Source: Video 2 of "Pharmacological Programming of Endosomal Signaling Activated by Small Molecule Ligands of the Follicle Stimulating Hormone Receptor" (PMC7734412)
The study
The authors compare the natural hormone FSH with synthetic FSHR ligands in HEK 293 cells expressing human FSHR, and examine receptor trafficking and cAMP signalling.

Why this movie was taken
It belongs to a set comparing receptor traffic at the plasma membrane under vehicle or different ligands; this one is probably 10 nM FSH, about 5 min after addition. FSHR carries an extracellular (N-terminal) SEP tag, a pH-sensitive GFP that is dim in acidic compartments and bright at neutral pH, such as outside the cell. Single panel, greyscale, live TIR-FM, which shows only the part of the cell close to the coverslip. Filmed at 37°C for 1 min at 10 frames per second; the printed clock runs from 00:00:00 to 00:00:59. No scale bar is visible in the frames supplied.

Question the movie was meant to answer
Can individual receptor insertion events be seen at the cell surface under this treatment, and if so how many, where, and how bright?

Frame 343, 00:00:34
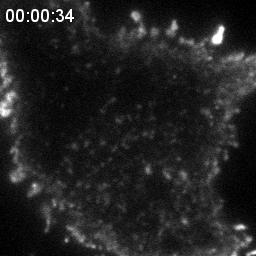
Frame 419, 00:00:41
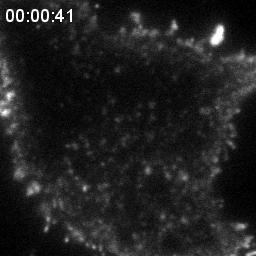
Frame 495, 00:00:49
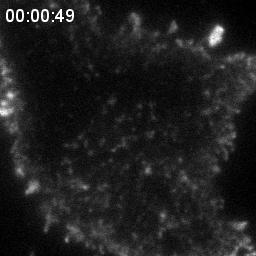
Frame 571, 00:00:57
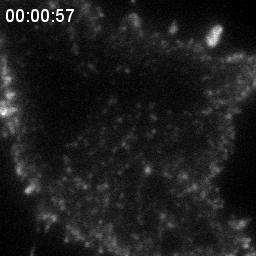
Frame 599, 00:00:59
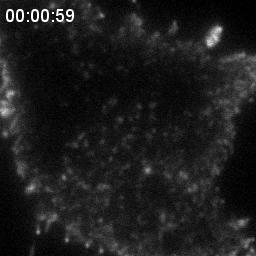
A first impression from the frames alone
Receptor spreads as an expanding patch whose centre empties first. Seen: FSHR-SEP lights up at 45.7 s, waits as a point for about 1.5 s, then swells at 47.2-47.6 s. The centre dims before the surround while the summed signal more than doubles. Known: free two-dimensional diffusion from a point keeps its maximum at the centre, so early emptying of the centre is not the expected profile. Inferred: the vesicle membrane may flatten and push receptor outward as a front. Alternatively, a dimple may remain at the fusion site, holding the central membrane higher and dimmer in the evanescent field, or receptor-poor membrane may arrive last. One event at 10 frames per second with compressed pixels could also give a noisy dip.

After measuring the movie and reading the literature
Receptor burst spreads; its hollow centre is unproven
One receptor-carrying vesicle waits about 1.4 s as a bright dot and then spreads into the cell surface, but the slight hollow seen in the middle of the patch is no bigger than image noise and an already dim spot in the membrane would give.

A vesicle carrying FSH receptor inserts at the lower left of this cell, and the first reader's timing is good. A dot appears in one step at frame 458, stays compact for about 1.4 s, then spreads from frame 472, its width growing from about 2 to over 5 pixels by frame 475, while the light around it rises several-fold. That is seen. That a pore opens first and the vesicle then collapses is an inference this movie cannot test.

The emptying centre is not established. In the untouched pixels there is a shallow dip at frames 476 and 477 (surround minus centre +5.4 and +4.0 grey levels), and none at 475 or 478; the resting membrane alone gives +3.3. Ordinary Gaussian patches with this movie's noise reach the largest of these deviations in 21% of simulations, or 41% if the patch follows the uneven resting membrane. A less lenient test gave p=0.019, for an event picked because it looked hollow, and a simple diffusion fit is too bright at the centre at frame 475. A slightly flat top is therefore possible. A real ring of this brightness is not: it would score +27, against -4 observed for frames 475-476.

A much deeper hole appears if the frames just before lighting are subtracted. A faint spot, probably the waiting vesicle, had been there for about 6 s and adds 33 grey levels at the very centre, so its loss leaves a hole of about that size. The paper's own background, the 30 frames before a burst, would include it.

In the B3 and T1 movies the centre was at least as bright as the surround in 28 of 30 events when first spread, and both exceptions reverse with another background. Three to five frames later, a third to a half of the 18 B3 events show a small dip, but the average does not, and none of 9 T1 events does. This event is the third or fourth flattest of 33.

The premise also needs care: diffusion itself makes the centre fall before its surround.

The paper counts bursts and compares brightness, and marks an event at about this place; I found nothing on spreading shape there, in Fig. 6 or in the supplements. Point release followed by diffusion is an established description (PMC5525284), and receptors held before release are known in neurons (PMC4217495).

Verdict: real insertion, ordinary spreading, hollow centre not above noise.

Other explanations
1. Flat-topped disc from a finite vesicle footprint laid down within a frame: about 14%. For: the diffusion-fit misfit. Against: the one disc I simulated did no better than the Gaussian (-12.1 +/- 4.8, p=0.04).
2. Dimple left at the fusion site: about 4%. Untested (needs polarised TIRF or a membrane dye). The site was dim long before the event, so none is needed; a long-standing height difference remains compatible.
3. Outward membrane-flow front: about 2%. It predicts a maximum moving outward; the maximum stays at r about 2-4 px and is central again at 478. A wider hollow at 481 (statistic +12.7) is against me, but there the whole signal is at most about 14 grey levels.
4. Compression: an 8-px block grid exists, but simulated recompression created no dip.
5. Premise: a centre that falls before its surround is what diffusion predicts; only a central minimum would be odd.

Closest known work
PMC5525284 (opened, passages), nearest: TIRF model of transferrin receptor and Langerin fusion with continuous release from a point, then diffusion. Same: sudden spot, delayed release, spreading patch. Differs: other cargo; no emptied centre in the passages read.
PMC4217495 (opened, passages): SEP-tagged receptors in neurons held at the insertion site before release. Same: hold, then lateral spread. Differs: neurons, other receptors; no ring in the passages read.
PMC5732320 (title and abstract opening only): LHR rapid recycling. PMC4452347 (abstract opening only): detection of GLUT4 vesicle fusion.
Left as new: nothing shown; only a possible flat top in one event.

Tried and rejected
My first version blamed the dip mainly on background subtraction. That explains the deep hole in my difference images, but the first reader used stills, and raw pixels also show a shallow dip; I tested that directly. Fixed v moving centre: the moving fit jumps to a neighbouring spot at 478. Diffusion fit: rms 15.16-15.30 for 0.54-1.6 um2/s (pixel 0.116 um estimated by me from the scale bar), so no coefficient is claimed. The a check nulls are Gaussians fitted to the same frames, which makes them lenient to a flat top. Automatic detection is permissive (1,814 hits in this movie) and was not used for counting; only 3 events of this movie gave a usable spread profile, and one (frame 431) flips sign with background (-0.69/+0.75). Some B3 bursts have a few saturated pixels. Not possible here: faster frames, polarised TIRF, uncompressed data.

